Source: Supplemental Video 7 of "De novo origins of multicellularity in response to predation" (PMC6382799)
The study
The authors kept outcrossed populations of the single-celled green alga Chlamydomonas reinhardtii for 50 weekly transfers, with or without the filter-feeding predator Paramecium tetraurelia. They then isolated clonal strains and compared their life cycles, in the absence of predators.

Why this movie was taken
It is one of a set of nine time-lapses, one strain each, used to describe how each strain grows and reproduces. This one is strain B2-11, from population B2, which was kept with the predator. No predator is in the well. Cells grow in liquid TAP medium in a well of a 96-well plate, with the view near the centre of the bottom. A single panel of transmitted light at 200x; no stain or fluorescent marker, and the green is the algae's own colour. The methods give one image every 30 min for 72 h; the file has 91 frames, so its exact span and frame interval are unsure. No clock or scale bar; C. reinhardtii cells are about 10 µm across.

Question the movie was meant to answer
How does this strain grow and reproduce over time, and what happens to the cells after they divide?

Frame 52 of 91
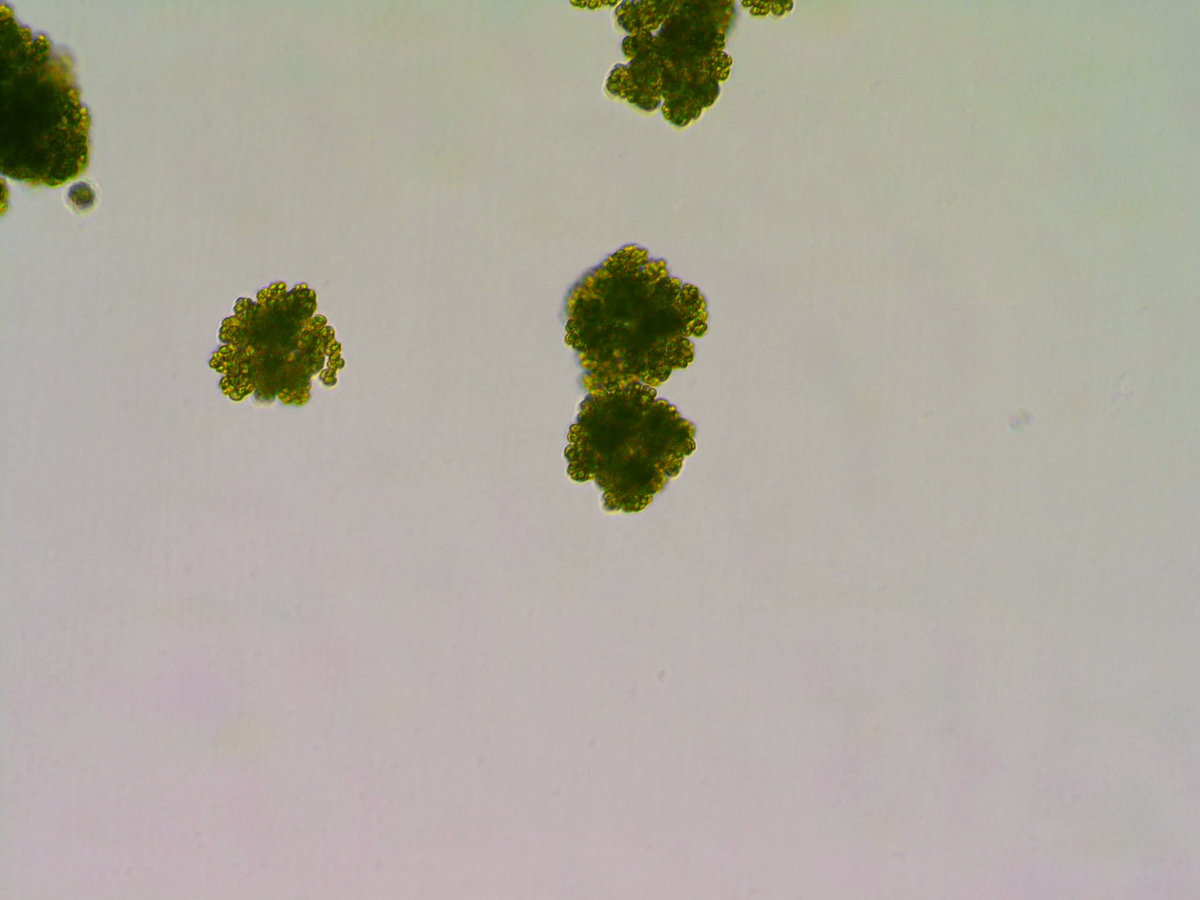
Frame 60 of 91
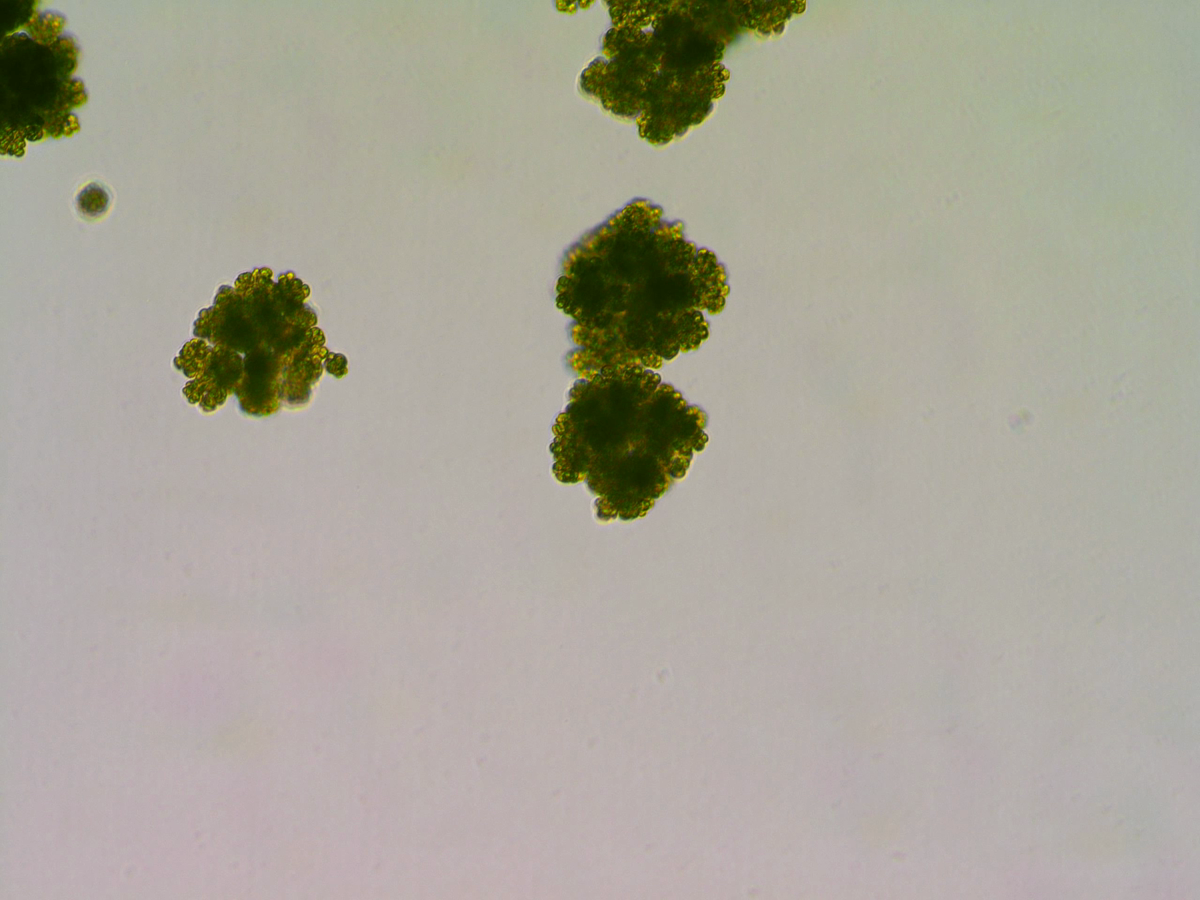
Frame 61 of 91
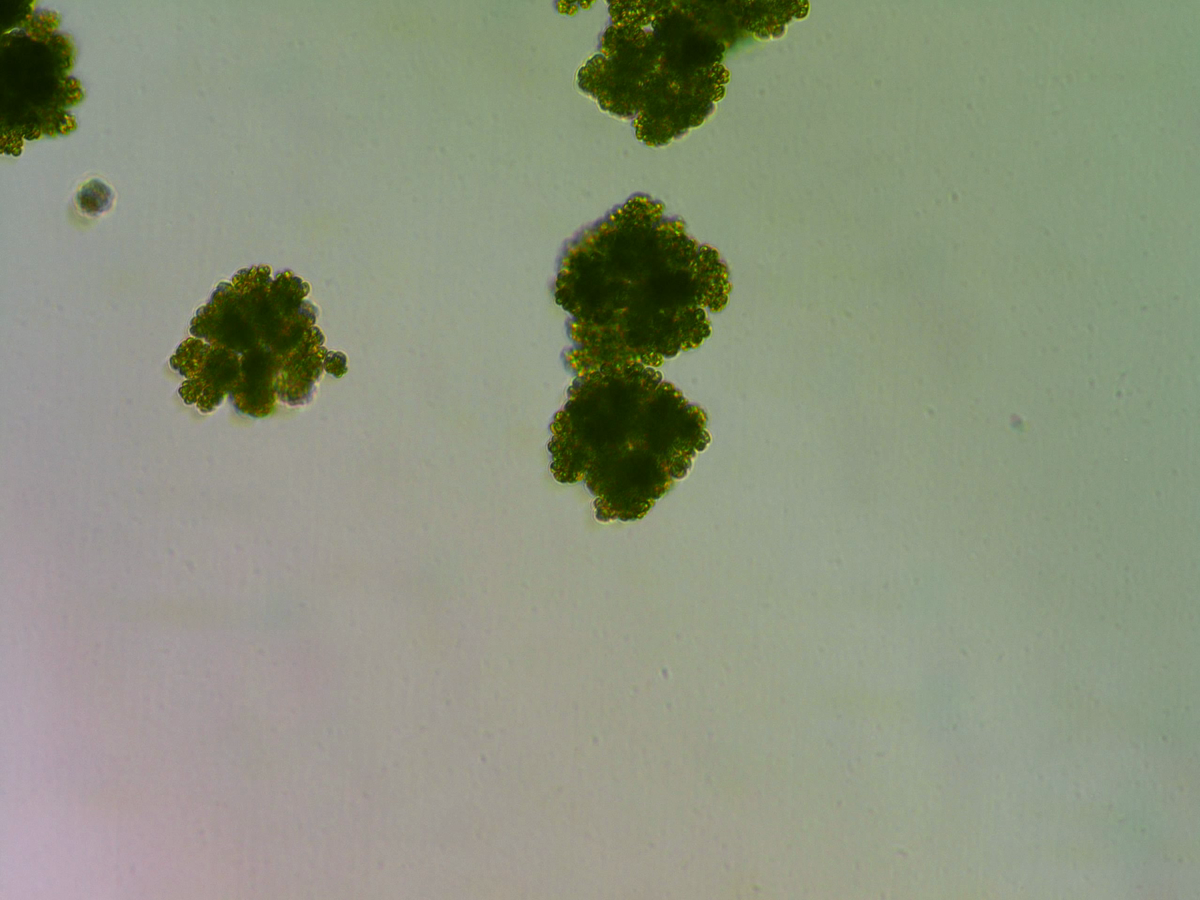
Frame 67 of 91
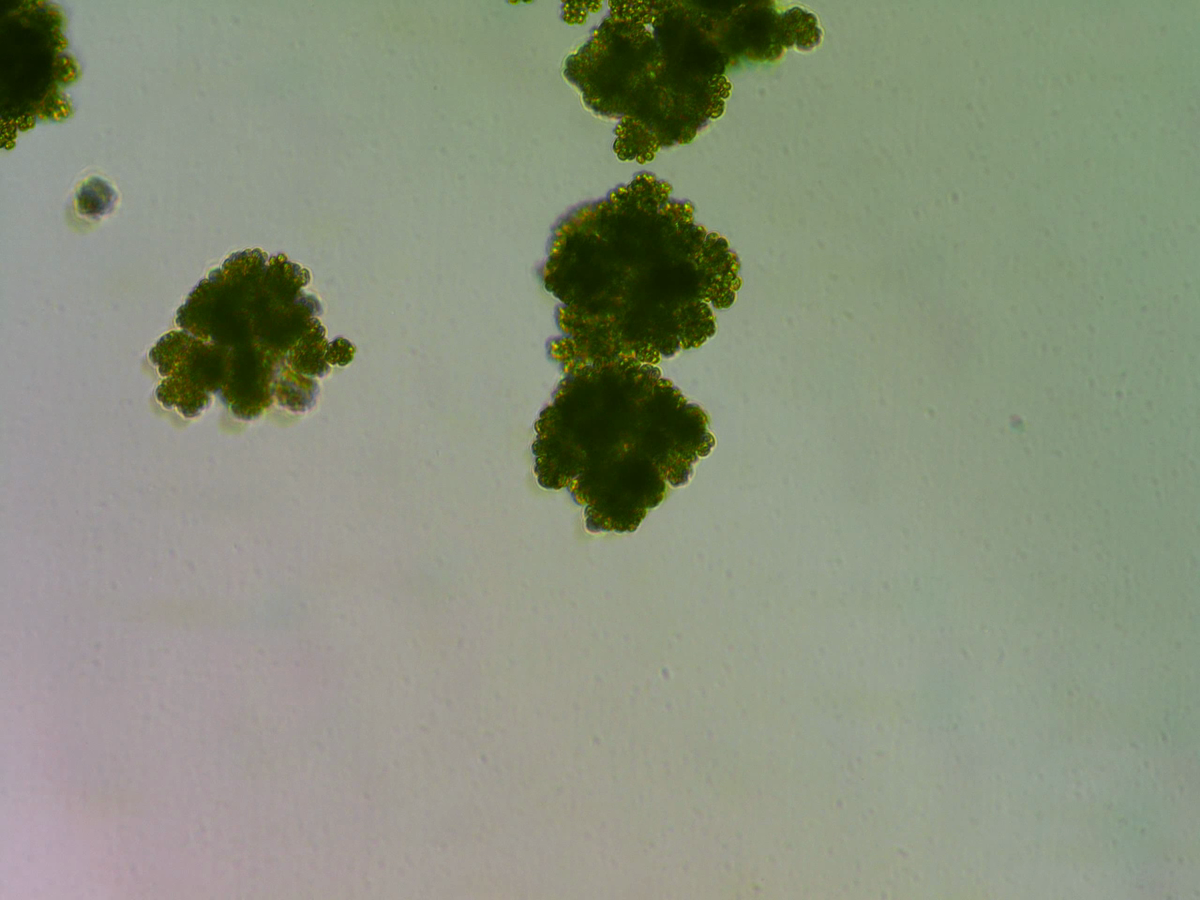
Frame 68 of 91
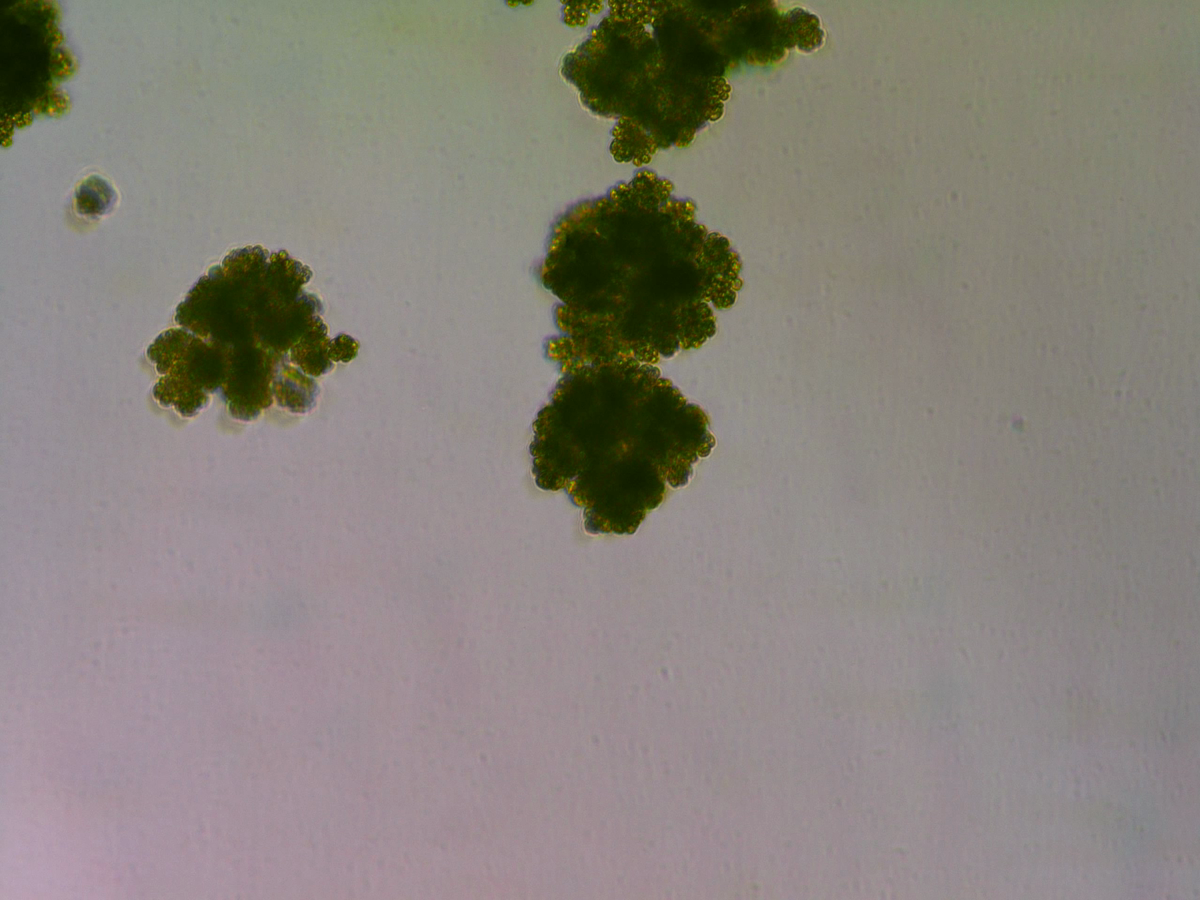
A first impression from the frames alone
A small multicellular body stands clear of a colony and grows into a lobed young colony. Seen: a body wider than one rim cell appears at the colony rim at about frame 43, is clear by about frame 52, more than doubles in width, and shows several lobes of small cells at frame 91. Inference: it is a viable multicellular propagule, so this strain may reproduce as groups without a single-cell stage. Background work summarised in the notes described motile single-celled propagules for this population, so a packet propagule would be a different route. Its origin is hidden, so settling from elsewhere remains possible.

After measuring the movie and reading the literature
Algal colony's small neighbour clump grows alone
One small clump of alga cells appears at the edge of a colony, comes free and grows into a new lobed colony, matching the group-by-group reproduction that the source paper already describes and counts for this strain.

Strain B2-11 grows as clumps of cells. In this movie one colony acquires one small haloed neighbour (n = 1), and the first reader asked whether it is a multicellular propagule. What could not be tested comes first: release was not seen, and neither parentage nor cell number at release can be measured in this file.

The observation holds. The rim is bare in frames 40-42 and the body is there at 43, partly hidden by the colony until 46 and mostly outside it from 47. It segments separately at 52, but the last step apart comes between 53 and 54, when the colony jumps about 15 px up and the body 11 px right while two other colonies hardly move. From then on it stays put and grows from 30 to 60 px in width, 3.9-fold in area, ending with about 7-8 lobes of small cells. Small dips at focus and lighting steps do not change the trend.

The interpretation is partly supported. By frames 47-53 the body has an uneven outline and internal domains, so it is very probably a packet of cells, and it is viable. Against this reading, control cells swell to a median of 23 px before dividing, so size does not show that it was multicellular at 43. It also appears whole between two frames. In Video 8 a similar body moved into place between frames, and in Video 9 one of two bodies is first seen clear of the rim. I therefore put parentage by this colony at about 70%, an inference.

All three bodies followed in Videos 8 and 9 also grew lobed. In Videos 1, 5 and 6 most small objects are 24 px or less at frame 30: 37 of 40, 97 of 108 and 71 of 94. That is the pattern in the source paper, which places B2-11, B2-03 and B2-04 in life cycle D, where clusters release multicellular propagules, and reports no motile propagules in them. Fig. 4 plots 51 propagules for B2-11, mostly 4-celled, from these time-lapses. About a dozen are single cells, so a claim of no single-cell stage goes too far.

The background note on motile single-celled propagules may come from the earlier motility paper on the same isolates or from the settling-selected lineage; the 2019 paper reports none for this strain. What is left is one measured growth curve for one propagule, not a new finding. The daughter is not seen to shed groups itself.

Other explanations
(1) A packet from another colony that drifted in (about 22%). For: sudden appearance; in Video 8 a body moved into place between f63 and f64, and one of two bodies in Video 9 is first seen clear of the rim. Against: here it is first seen in contact with the rim and partly hidden by it for four frames. It would still be a group propagule. (2) One large non-motile cell that divided in place between 43 and 52 (about 7%). For: K1 cells reach a median of 23 px before division; about a dozen of the 51 B2-11 propagules in Fig. 4 are single cells. Against: uneven outline and domains at f47. (3) Settled swimmer (about 1%): the paper reports no motile propagules in this strain; none were detected here in sampled frames, but a fast swimmer could be missed at this interval. (4) Focus or compression artefact, or debris: excluded by 49 frames of persistence and 3.9-fold area growth. (5) Still tethered: a loose link up to f53 is possible, since it moved when the colony moved; not supported after f54.

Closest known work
PMC6382799 (source, opened): same strain, same movie, same phenomenon, counted; what it does not plot is the growth of one propagule. PMC5790280 (opened): motility of the same B2/B5/K1 isolates; reports motile UNICELLULAR propagules from multicellular cultures at a 16-cell burst size, possibly the origin of the first reader's background note; the 2019 paper reports none for B2-11, B2-03 and B2-04. PMC6124120 (opened): settling-selected C. reinhardtii whose clusters regrow from motile unicellular propagules, a different route. PMC8270964 (only the opening seen in search): heritable group growth under rotifer predation; propagules not checked. Left as new: one growth curve, n = 1.

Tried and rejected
Stage drift as the cause of separation: rejected, two other colonies moved under 3 px at 53-54. A fixed background spot for drift: unusable, the minimum jumped about. Width as proof of multicellularity: rejected, single control cells get nearly as wide. 'No single-cell stage': too strong, about a dozen of 51 propagules in Fig. 4 are single cells. My first wording 'overwhelmingly single cells' for Video 6: narrowed, 23 of 94 objects exceed 24 px. The automatic count of detached bodies misses bodies touching a colony, as in Video 9, and misses this body by size after f74 (limit 45 px), so it is no test of absence. Bodies at the bottom edge (f82-91) are out of focus and enter from the edge, so they were not counted. The lobe beside the left colony (f48-91) stays attached, so it was not counted as release.

